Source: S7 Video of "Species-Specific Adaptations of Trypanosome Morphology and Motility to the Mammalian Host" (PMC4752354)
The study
The authors use high-speed light microscopy to compare how four livestock-infecting African trypanosomes (Trypanosoma vivax, T. brucei, T. evansi and T. congolense) swim in blood, in media of different viscosity and among micropillars. The parasites come from infected animals.

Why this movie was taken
It is an annotated example from the single-cell analysis, in which flagellar beats are followed one by one. It shows T. vivax (strain IL 1392, according to linked videos) in a fresh, undiluted wet film of mouse blood, among red blood cells. Transmitted light, no fluorescent marker, recorded at 500 fps (2 ms per frame). One field, shown rotated on a black background and reoriented during the movie. Blue, yellow and red overlays are drawn by the authors: they trace the flagellar waves, the cell's path and the position of its posterior tip; alternating colours probably mark successive beats, but no colour key is given. Printed clock about 760 to 1228 ms; playback is slowed or held in places. No scale bar seen.

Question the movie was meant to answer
How do the oscillation of the flagellum and the waves along the cell relate, beat by beat, to the movement of the cell?

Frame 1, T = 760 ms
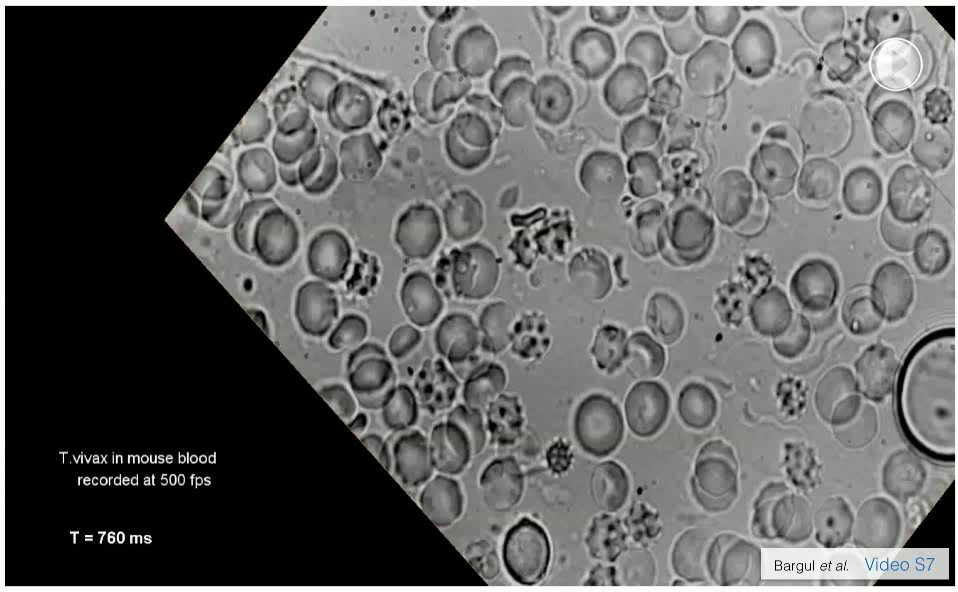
The system is a swimming parasite, *Trypanosoma vivax*, working its way through plasma crowded with mouse red cells. From work on trypanosomes generally, dyneins slide the microtubule doublets of a single flagellum. Because the flagellum is attached along most of the body, each bend also deforms the elastic microtubule-supported cell. Waves running from the anterior flagellar tip toward the base drive the cell tip-first, while base-to-tip waves reverse or reorient it (PMC3499580, *T. brucei*). At this size viscosity dominates, so the cell does not coast and each beat's displacement should depend on that wave's shape, direction and completeness.

One parasite is already faintly visible as a long wave, about 20 µm from end to end. Its thin end arches over an open plasma lane, its middle dips under the lowest red cell of a cluster, and its thicker end rises beside overlapping red cells. The thin end is probably the free flagellum at the anterior and the thick end the cell body. Short dark curves beside the rounded red cell and small echinocyte across the lane probably belong to a second parasite. One frame cannot show swimming. Several red cells are spiky echinocytes, a shape change common in wet films and not necessarily caused by the parasite.

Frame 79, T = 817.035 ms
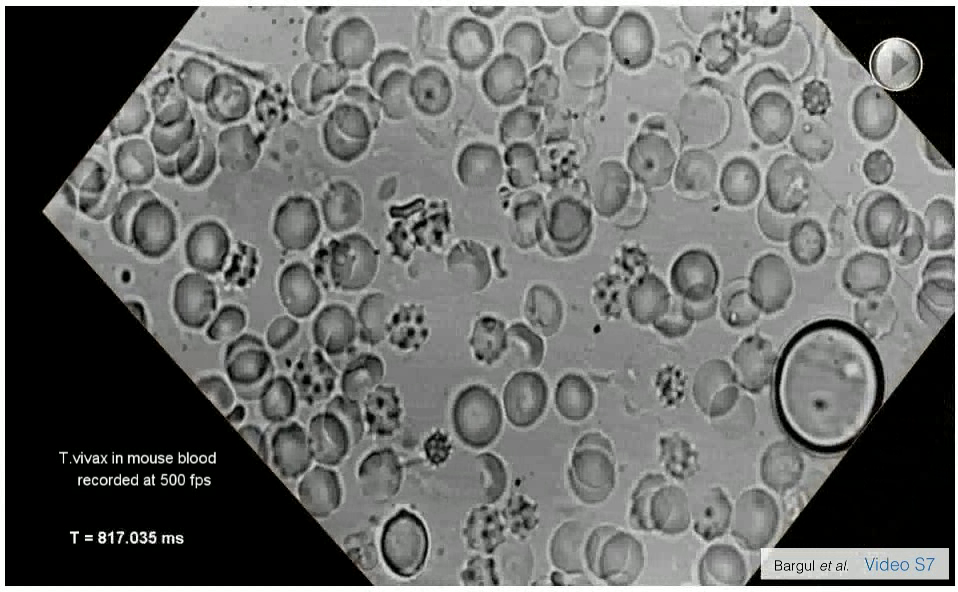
The parasite is beating: bends run along it from the thin end toward the thick end, as expected if the flagellar tip leads and waves travel tip-to-base. The long wave at 760 ms shifts its crest along the body, a trough crosses the lane by about 790 ms, and between 804 and 813 ms a new arch enters the lane and moves back toward the small echinocyte. These 57 ms therefore hold about one and a half beats, faster than the roughly 18 a second reported for *T. brucei* (PMC3499580).

The lowest red cell of the cluster tips from a broad face to a dark crescent between about 766 and 776 ms, just as the parasite's body passes under it, while red cells across the lane keep their shape. The swimmer probably nudges it; *T. brucei* can displace red cells but not deform them (PMC3499580). Otherwise the red cells keep their arrangement, so the plasma is not streaming and the steady slide of the field is the view being moved. The short dark curves beside the rounded red cell and echinocyte also bend but stay there, probably a second parasite beating in place.

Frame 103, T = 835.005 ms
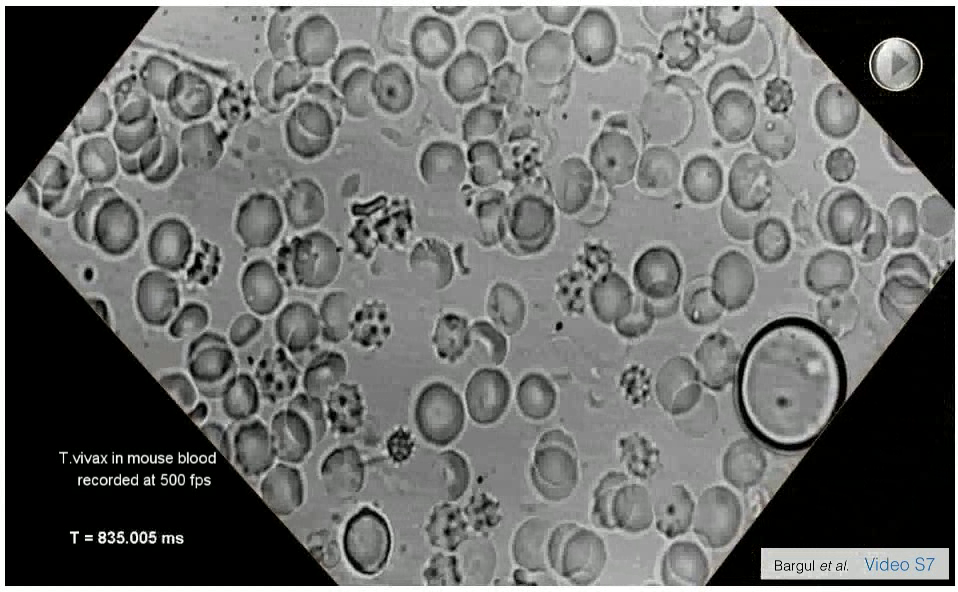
The parasite sends another trough through the plasma lane, continuing its tip-to-base rhythm. By about 823 to 829 ms the body forms a bowl from the rounded red cell to the small echinocyte, with its thick end rising toward the red-cell cluster. By 835 ms the trough has moved back, leaving a slanting piece beside the echinocyte, and a small arch has entered the lane ahead of it. The interval covers about half a beat, which fits one bend being replaced by its opposite.

Net progress is too small to judge here. The red cells, echinocytes and small particles shift together and keep their spacing, so this is the view being moved, with no sign of plasma flow. The tipped red cell at the edge of the cluster keeps its crescent outline, so the nudge from the passing body is not undone at once. The short dark curves beside the rounded red cell and echinocyte stay where they are, apart from the swimmer.

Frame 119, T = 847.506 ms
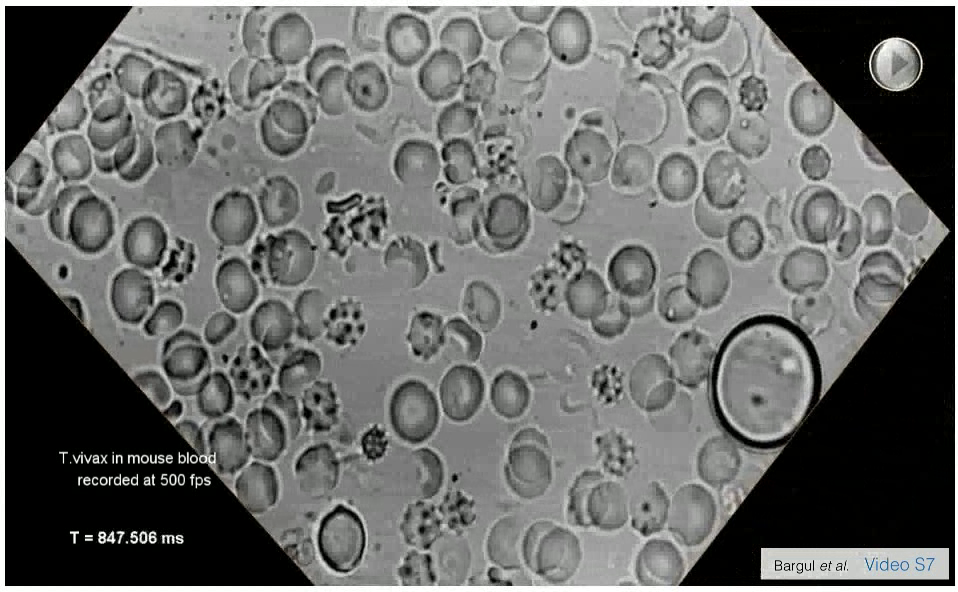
The parasite passes the new arch backward along its body, so the bend that entered the lane at its thin front now shapes its thick rear. At 835 ms the arch is a faint line near the middle of the lane; by 847 ms it is a broad dark curve close to the small echinocyte. That is about a third of a beat, and the direction again runs from the thin anterior end toward the posterior.

The small hooked outline below, between the rounded red cell and the echinocyte, is a separate body and probably a second parasite. It flexes but stays in place, so the two cells beat in the same plasma with very different progress.

The red cells and echinocytes keep their shapes and spacing while the whole field slides with its borders, so the view is still being moved and the plasma is not flowing. At a few micrometres per beat the swimmer would gain only about 1 µm here, too little to see in so faint a body.

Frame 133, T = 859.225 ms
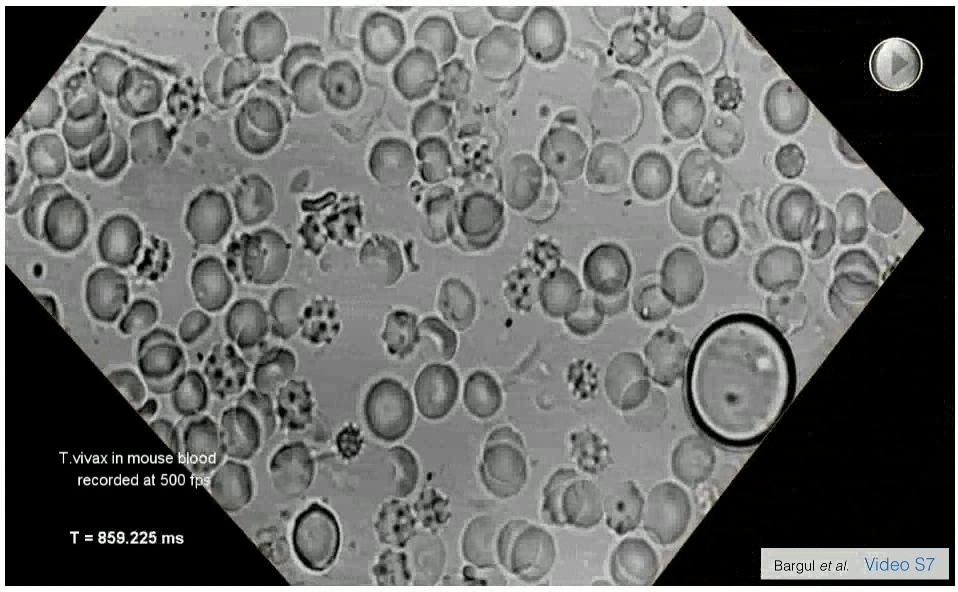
The swimming parasite replaces its arch by a trough, as expected when dynein activity switches sides of the axoneme and the next bend follows the last one down the body. The thick arch near the small echinocyte runs out toward the posterior over these 12 ms, and the rear of the body now rises as a slanting dark curve from the rounded red cell toward the echinocyte. The small hooked curve below persists unchanged in place, because it belongs to the second parasite.

The red cells on either side keep their shapes and spacing, so the slide of the whole view cannot explain the change. About a third of a beat has passed. Only the thicker posterior half has strong contrast; the thin flagellar front is lost against the plasma, so what looks like a short body changing shape is the rear of a longer wave. The neighbouring red cells are not visibly displaced in this interval.

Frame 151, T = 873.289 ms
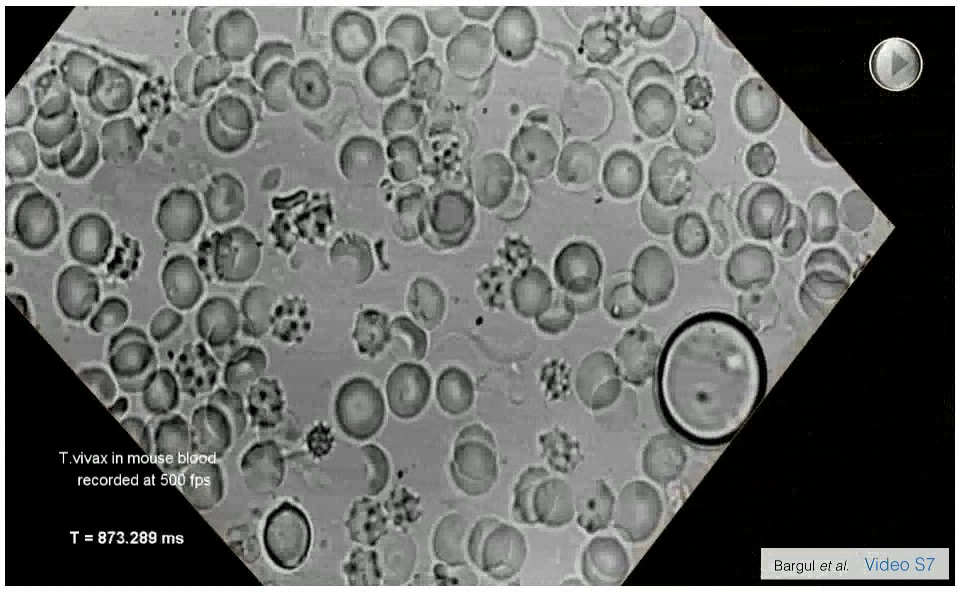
The swimming parasite carries its trough toward its posterior while the next crest forms in front, so about one full wave now lies along the body. Over these 14 ms the slanting curve becomes a shallow bowl farther back in the lane, near the small echinocyte, and a thinner arch can be seen leading forward to the folded red cell. The bowl moves about 4 µm past red cells that keep their positions. A bend that changes place in this way is a travelling wave, not the whole cell flexing on the spot.

The thick rear and thin front also make the direction clear: the wave runs from the anterior end toward the posterior, the pattern known to drive trypanosomes forward. The short curved piece below the swimmer stays in its place, beside the rounded red cell and echinocyte. Another slender outline beside the overlapping red cells, toward the large dark-rimmed object, is probably a further parasite, with only slight change here.

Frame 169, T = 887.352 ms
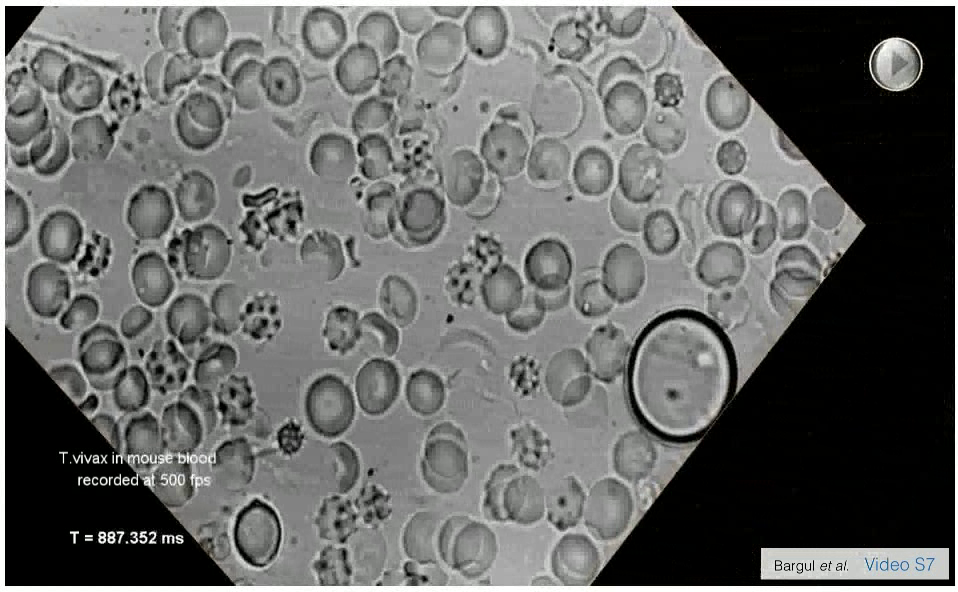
The swimming parasite completes half a beat in the stretch of lane being watched: the trough runs out at the posterior and the crest behind the flagellar tip takes its place. The bowl at 873 ms gives way to a slanting line and then, at 887 ms, to an arch between the rounded red cell and the small echinocyte. This is not one part of the body bending back and forth on the spot. The arch is the crest that was nearer the folded red cell 14 ms ago, now about 6 µm farther back.

That speed, roughly 400 µm/s past the red cells, far exceeds any visible advance of the cell, as expected for a wave slipping through viscous fluid. Red-cell neighbours keep their spacing. The second parasite's short curves remain below the arch, and the slender outline beside the overlapping red cells changes only slightly.

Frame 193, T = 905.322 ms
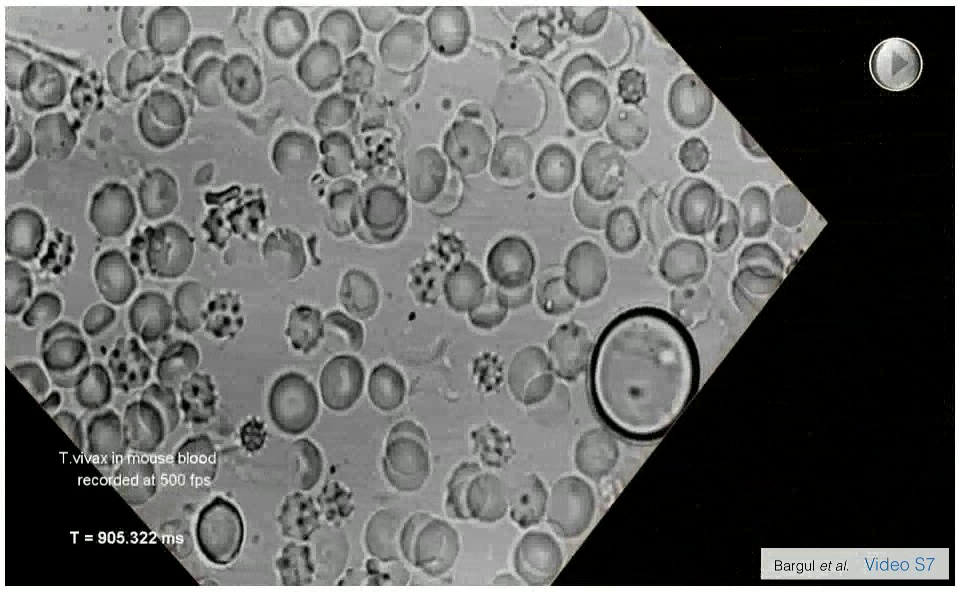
The swimming parasite passes its crest to the rear and brings the next trough into the lane, continuing the same travelling wave. The arch is still in the lane at about 893 ms, its rear part then slants steeply, and by 905 ms a new bowl has formed with its thick end hooked up toward the small echinocyte. The hook is therefore the rear of a trough that has come down the body from the front, rather than a bend starting at that end.

The trough repeats a shape last seen in the lane near 870 ms, so one cycle takes about 35 ms, or close to 28 beats a second. The piece below the swimmer stays put and belongs to the second parasite. Red cells along the lane keep their positions. The swimmer's thin front is hard to see, but its line points toward the folded red cell.

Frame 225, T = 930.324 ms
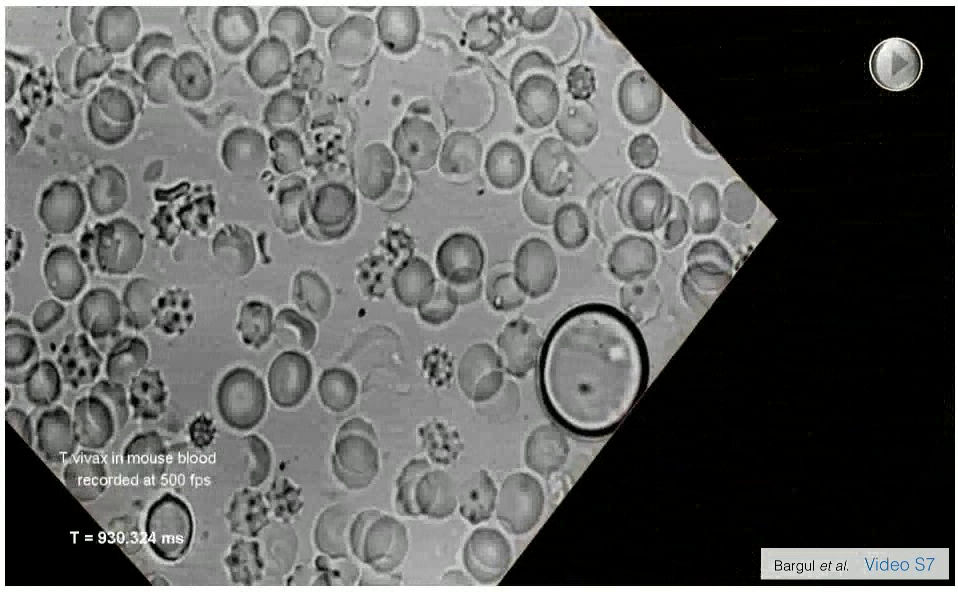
The swimming parasite completes another cycle, with the trough running out behind and a crest arriving from the front. The bowl at 905 ms gives way to a steep slant by about 918 ms, and by 924 to 930 ms the body again arches between the rounded red cell and the small echinocyte. The last such arch was at about 893 ms, so the rhythm is about 36 ms, near 28 beats a second.

This arch sits about 2 µm farther toward the folded red cell than the one before it. Comparing equal phases thus begins to reveal net progress of a few micrometres per beat, which the 6 µm swing of each bend otherwise hides.

The front of the arch now leads toward the folded red cell, whose curved profile begins to flatten and tilt while more distant red cells do not change. The swimmer's tip is probably pressing on it. The fainter curve beneath the arch is the second parasite, still in its place.

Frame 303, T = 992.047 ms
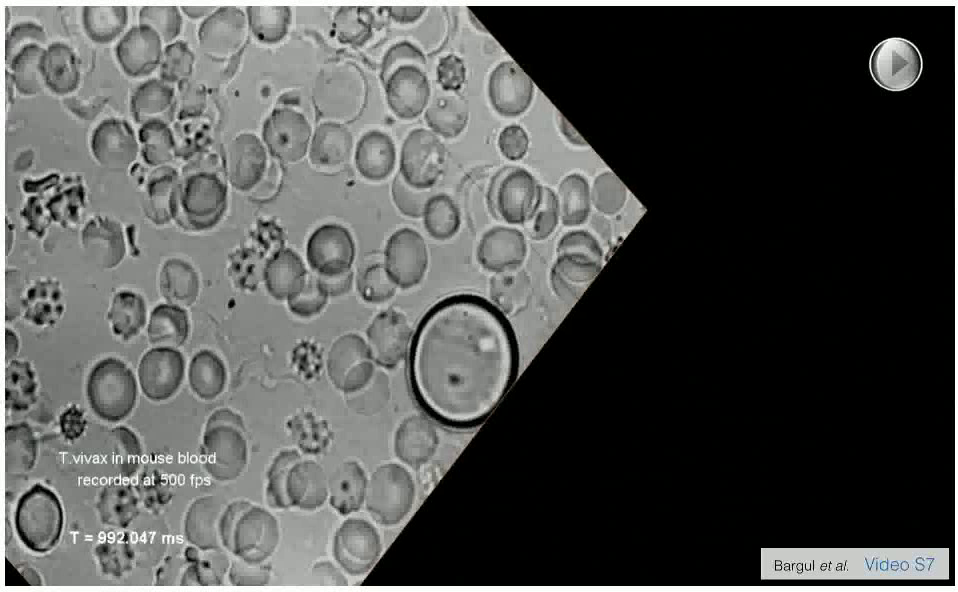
The swimming parasite leaves the plasma lane, its front passing the folded red cell while regular waves still run down its rear. Its thick body forms a bowl near 943 ms and an arch near 962 ms, about 36 ms after the last one and again about 3 µm farther on. By 985 to 992 ms only a faint line of its body remains beside the folded red cell.

The folded red cell turns steadily from a crescent to a rounder face, and the echinocyte next to it changes outline and shifts by up to about 1 µm. Distant red cells do not change, so the parasite, whose body leads straight to these cells, is the likely cause. Displacing red cells without deforming them is known for *T. brucei* (PMC3499580).

The wavy line left low in the lane, from the rounded red cell to just below the small echinocyte, is the second parasite. It carries several short bends and stays put, unlike the long single wave of the swimmer.

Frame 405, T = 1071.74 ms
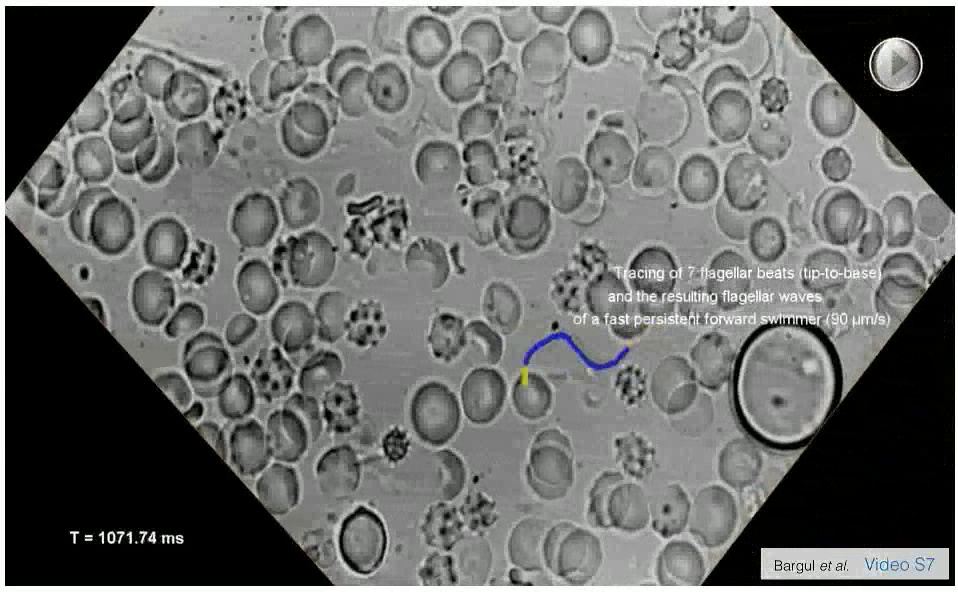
The parasite first seen at 760 ms is shown again, now traced: the footage restarts at about 995 ms while the clock runs on, so 1072 ms repeats about 837 ms. The traced *T. vivax* is therefore the same swimmer, labelled a fast, persistent forward swimmer at 90 µm/s with tip-to-base beats. The traces show how it moves. A new bend appears at the end leading into the lane at about 998, 1036 and 1071 ms, and each earlier bend travels back toward the end beside the red-cell cluster, the way the authors' arrowheads point.

The body spans about 18 µm, close to one full wavelength, so a crest and a trough push on the plasma together and their sideways forces partly cancel. Over the two beats from 998 to 1071 ms both ends advance 6 to 7 µm past the red cells, close to the labelled speed. The leading end swings several micrometres from side to side, while the posterior follows with a steadier advance. The short curves beside the echinocyte are left untraced, as expected for a second parasite.

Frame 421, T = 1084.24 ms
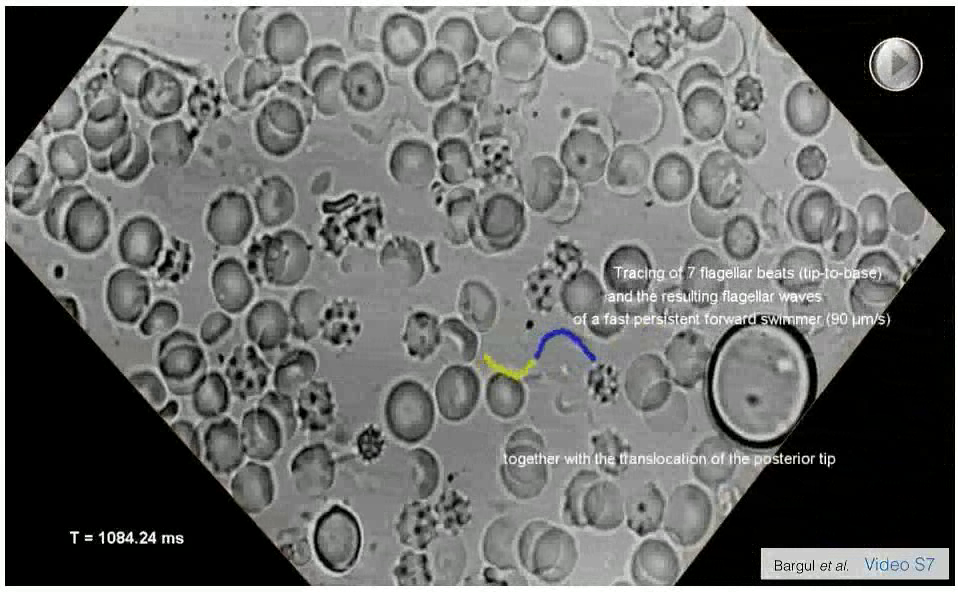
The parasite sends a new flagellar wave down its body. A short stub at the leading end, over the rounded red cell, grows within 12.5 ms into a full trough reaching toward the folded red cell. The crest behind it slides toward the small echinocyte, and the older trough runs out at that end. Bends therefore enter at the anterior flagellar tip and travel toward the posterior, supporting the tip-to-base label.

The crest moves nearly 5 µm backward past unmoved neighbours, about 380 µm/s, while the posterior end advances about 1 µm, consistent with 90 µm/s. Such slip is expected in viscous fluid: the wave far outruns the cell it propels. Relative to the body the crest covers about a third of a wavelength, which suggests about 28 beats a second, in line with the spacing of the beats already marked. The leading tip gains about 2 µm, but part of that is the new bend reaching forward.

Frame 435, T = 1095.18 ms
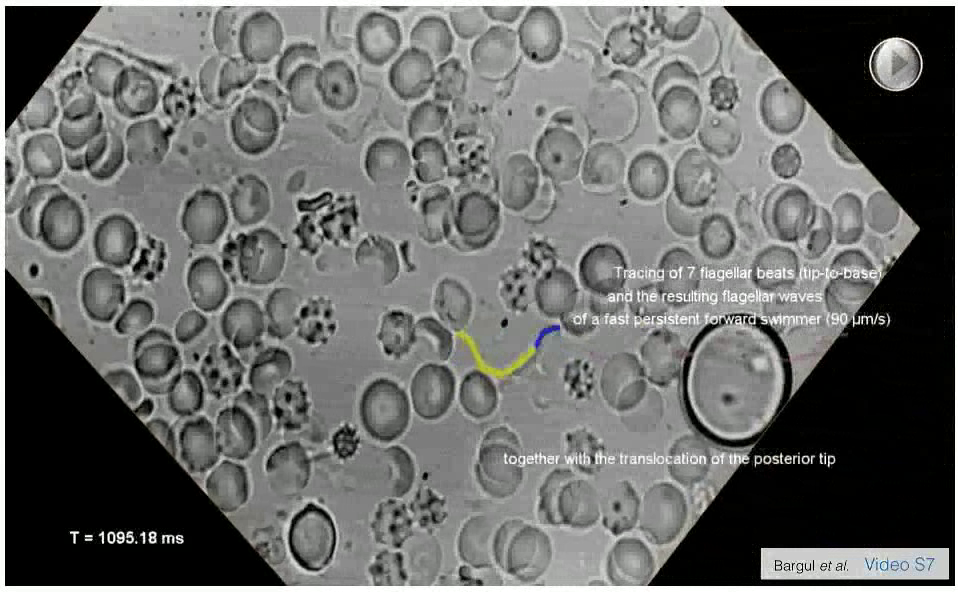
The parasite hands over from one bend to the next: a deep trough spreads along the body as the older crest runs out at the posterior. Over 11 ms the trough's traced stretch grows from about 8 to 13 µm, while the boundary between the two bends moves about 4.5 µm toward the posterior past unmoved red cells. The crest shrinks to a short upward stub, further support for tip-to-base propagation.

Both ends swing sideways. The anterior end sweeps about 3 µm to the edge of the folded red cell, and the posterior end moves about 4 µm sideways but only about 2 µm forward. The posterior tip therefore follows a zigzag, with lateral bending movements larger than the net advance.

The trough takes up most of the roughly 17 µm body at this phase, because little of the crest is left. A single long wave shaping the whole cell, rather than several short ones, suits a long stride per beat.

